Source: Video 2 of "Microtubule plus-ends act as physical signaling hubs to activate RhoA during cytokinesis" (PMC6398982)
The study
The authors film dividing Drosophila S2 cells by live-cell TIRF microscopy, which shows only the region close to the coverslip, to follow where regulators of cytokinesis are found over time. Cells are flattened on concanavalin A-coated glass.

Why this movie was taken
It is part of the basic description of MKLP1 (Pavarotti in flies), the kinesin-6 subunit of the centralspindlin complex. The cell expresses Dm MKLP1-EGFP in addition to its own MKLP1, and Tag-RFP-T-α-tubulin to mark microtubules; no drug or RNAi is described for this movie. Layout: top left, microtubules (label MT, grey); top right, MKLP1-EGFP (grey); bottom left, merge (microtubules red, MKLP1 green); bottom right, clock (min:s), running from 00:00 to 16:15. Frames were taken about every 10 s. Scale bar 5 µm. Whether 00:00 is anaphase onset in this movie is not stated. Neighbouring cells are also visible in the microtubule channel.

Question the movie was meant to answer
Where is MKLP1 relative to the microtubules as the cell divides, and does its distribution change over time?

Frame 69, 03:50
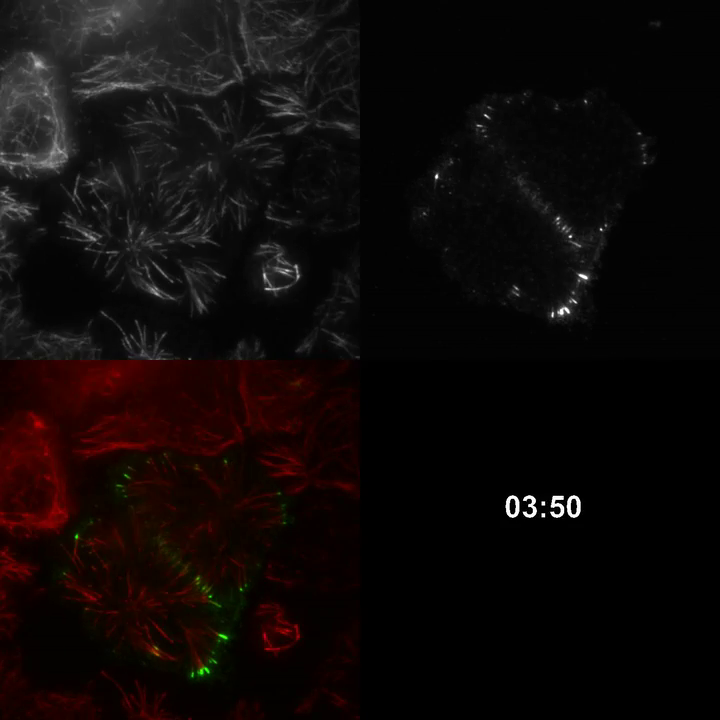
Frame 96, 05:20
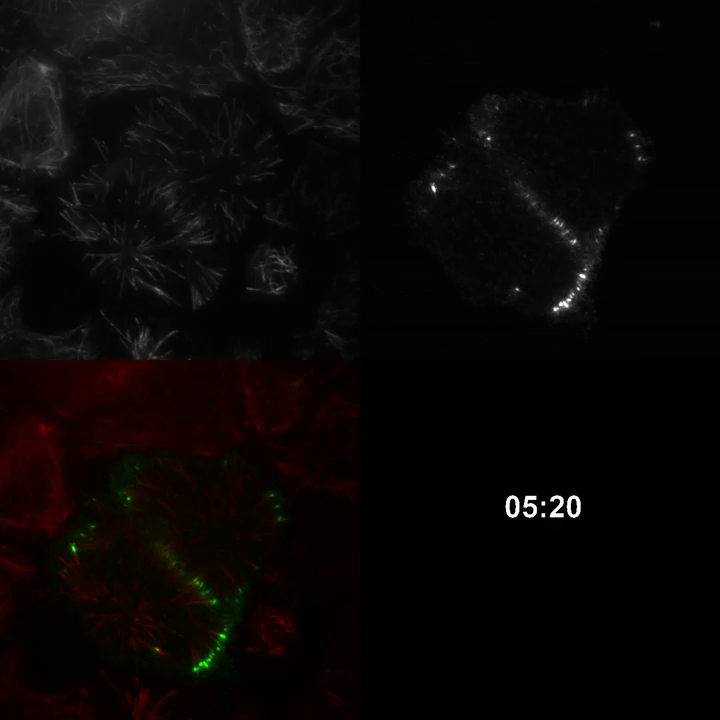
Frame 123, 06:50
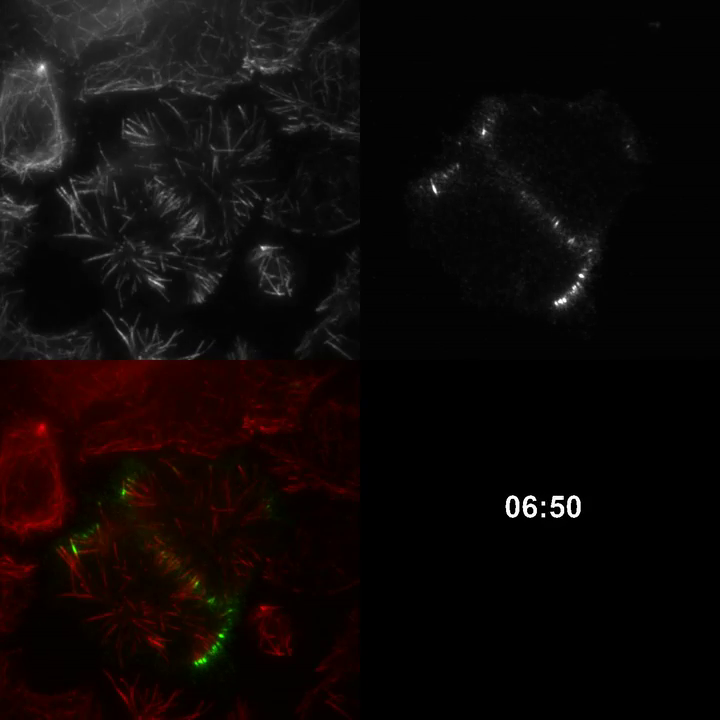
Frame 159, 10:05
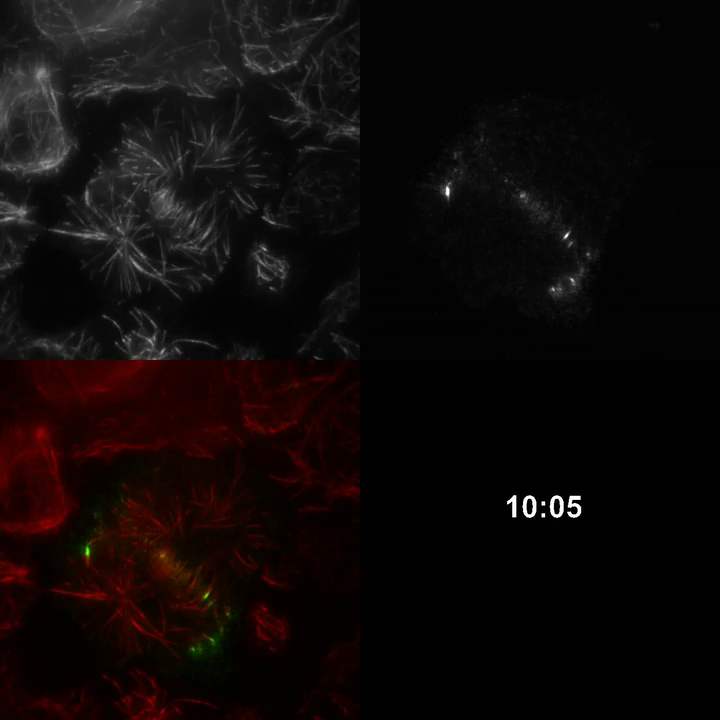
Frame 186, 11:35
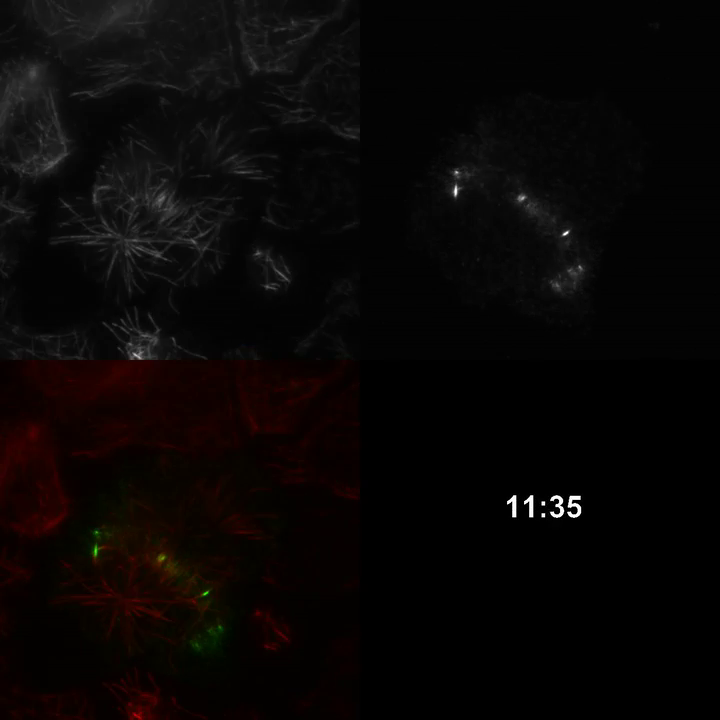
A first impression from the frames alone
A diffuse cortical MKLP1 patch appears before a bright microtubule-tip bundle forms at the same place. Seen: separate caps here (02:30-04:10) give way by about 05:10-05:20 to a diffuse MKLP1 patch with few bright tips. Then, around 06:20-06:50, a bright spot forms within it on the end of a small splayed microtubule bundle. After the pause the spot is gone and haze remains. The simple picture is delivery from tip to membrane, but here a patch also precedes a strong tip. Inference: membrane centralspindlin, or the Rho-active cortex it marks, may capture and bundle microtubules and reload their ends, giving feedback in both directions. The notes describe the patch and the late spot but do not link them in this order.

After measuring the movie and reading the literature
The microtubule bundle was there before the patch
At one site in one cell, a hazy patch of the division motor MKLP1 does come before a bright late streak, but microtubules tipped with MKLP1 were already there before the patch, so the movie does not show a patch capturing a newly arriving bundle.

In anaphase, fly centralspindlin rides on microtubule tips, gathers at the equatorial cortex and cross-links microtubules. The first reader proposed a further direction: a cortical MKLP1 patch comes first, then captures a bundle whose tips light up. The evidence is one site in one cell.

Limits first. This movie has no myosin, Rho, membrane or filament-polarity marker, and nothing tests exchange between patch and microtubules. Cause is therefore untested in either direction. No opened movie was shown to repeat the full sequence.

Part of the observation is real. A hazy patch forms at the second aster's flank in a zone where tubulin is close to empty background. Bright caps fade, with spot contrast falling from 132 at 04:30 to 50-68 for much of 04:40-06:20, and a bright object grows to 180 at 07:10. So the patch does precede the strong late signal.

It does not precede the bundle. With channels correctly registered, a splayed bundle with capped ends is there from about 02:10-02:30 and is still there when the patch and the streak form. After bright spots are masked, tips pass 25% of their rise at 01:50 and haze at 03:50; an unmasked measure gives 120 and 180 s. Tips come first in 1 of 1 event at this site. Elsewhere the order is thin: of four sites in Videos 3 and 13, one gave a measurable haze onset with tips first, in a drug-treated cell next to its wash-in gap; one was equivocal and two had no onset. This cell's right brush was mixed, with haze earlier at the 50% level.

The late object is a streak 1.5-2.0 µm long at 76-91°, across a microtubule fan at about 149-167°, with a microtubule visible beneath it. Cross-linking of held ends is the likeliest reading, about 60%. Against it, some dim spots were already steep before the bright phase, the tubulin angle is noisy, and the ends barely move.

The source paper reports the same ingredients and shows MKLP1-bundled oblique tips at the other end of this cell's equator. Its tip-tracking kymograph and ECT2, Rho and myosin figure do not show this patch. EB1-depleted cells have diffuse equatorial MKLP1, so the haze need not come from tips.

After the pause the streak and most of the haze are gone; their fate in the unimaged 85 s is unknown.

What remains is one dim-then-bright sequence that could involve reloading from the cortex. I score it low.

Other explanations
1. Cortical centralspindlin or Rho-active cortex reloads or clusters ends already beside it, about 20%. For: brightening occurs inside the patch while the bundle stays. Against: haze and streak rise together at 06:40-07:00; no reporter. The stronger form, capture of a new bundle, is contradicted by 1 of 1 event.
2. Haze recruited directly rather than delivered by tips, about 40% as a contributor, compatible with the main reading. For: Video 22 and Fig 5A show diffuse equatorial MKLP1 after EB1 depletion; paper text says ΔC and ΔPTIV RacGAP50C keep equatorial cortical localisation. Against: here haze follows tips by roughly 1-2 min.
3. Haze is many unresolved or oblique tips, about 15%. For: Fig 4C shows oblique brushes whose tips alone enter the TIRF field. Against: distal tubulin close to empty background, though steep single tips could escape this test.
4. Optical halo, focus, bleaching or display, about 5% for the patch. Against: haze is strong when spots are weakest; interior is steady before the pause; haze survives masking. The loss across the pause could be partly focus.

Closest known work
Nearest: PMC6398982 (source, opened). Same cell; tips, cortical MKLP1 and bundling of crossing microtubules all reported. Left as new: only that at one flank the caps dim within a haze before a transverse streak brightens, n = 1.
PMC3325936 (Frenette 2012, opened by keyword): anillin-Ect2 proposed to stabilise microtubules at the equatorial cortex, with less cortical microtubule signal after depletion; same cortex-to-microtubule direction, but human cells and no order of patch and bundle.
PMC4838857 (Tum/RacGAP and Pav; abstract opening only, not opened): Pav and centralspindlin bundle microtubules strongly.
PMC4029619 (Orbit/CLASP; abstract only): microtubule contact and myosin in fly male meiosis.
Vale 2009 and Basant 2015 are cited by the source; neither was read.

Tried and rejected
Misregistered overlay. Spot-haze cross-correlation: lag 0 s, r = 0.61, dominated by the late streak. First multi-site script stopped on an error and another returned nothing; simpler versions ran. Comparison sites: right brush gave haze before spots at the 50% level (170 versus 190 s) but spots first at 25% (120 versus 160 s) in a check, and no haze onset once spots were masked. Lower-left and upper-right boxes gave weak or no signal, including a bright streak visible by eye at lower left, so those boxes were badly placed and are not negatives. Video 3 haze is speckled from the start: no onset at 2 of 2 sites. Video 13 upper: spots early, haze equivocal (no 5-SD onset; 25% at frame 104). Videos 11 and 18 lack tubulin; Videos 11, 18 and 22 judged by eye.

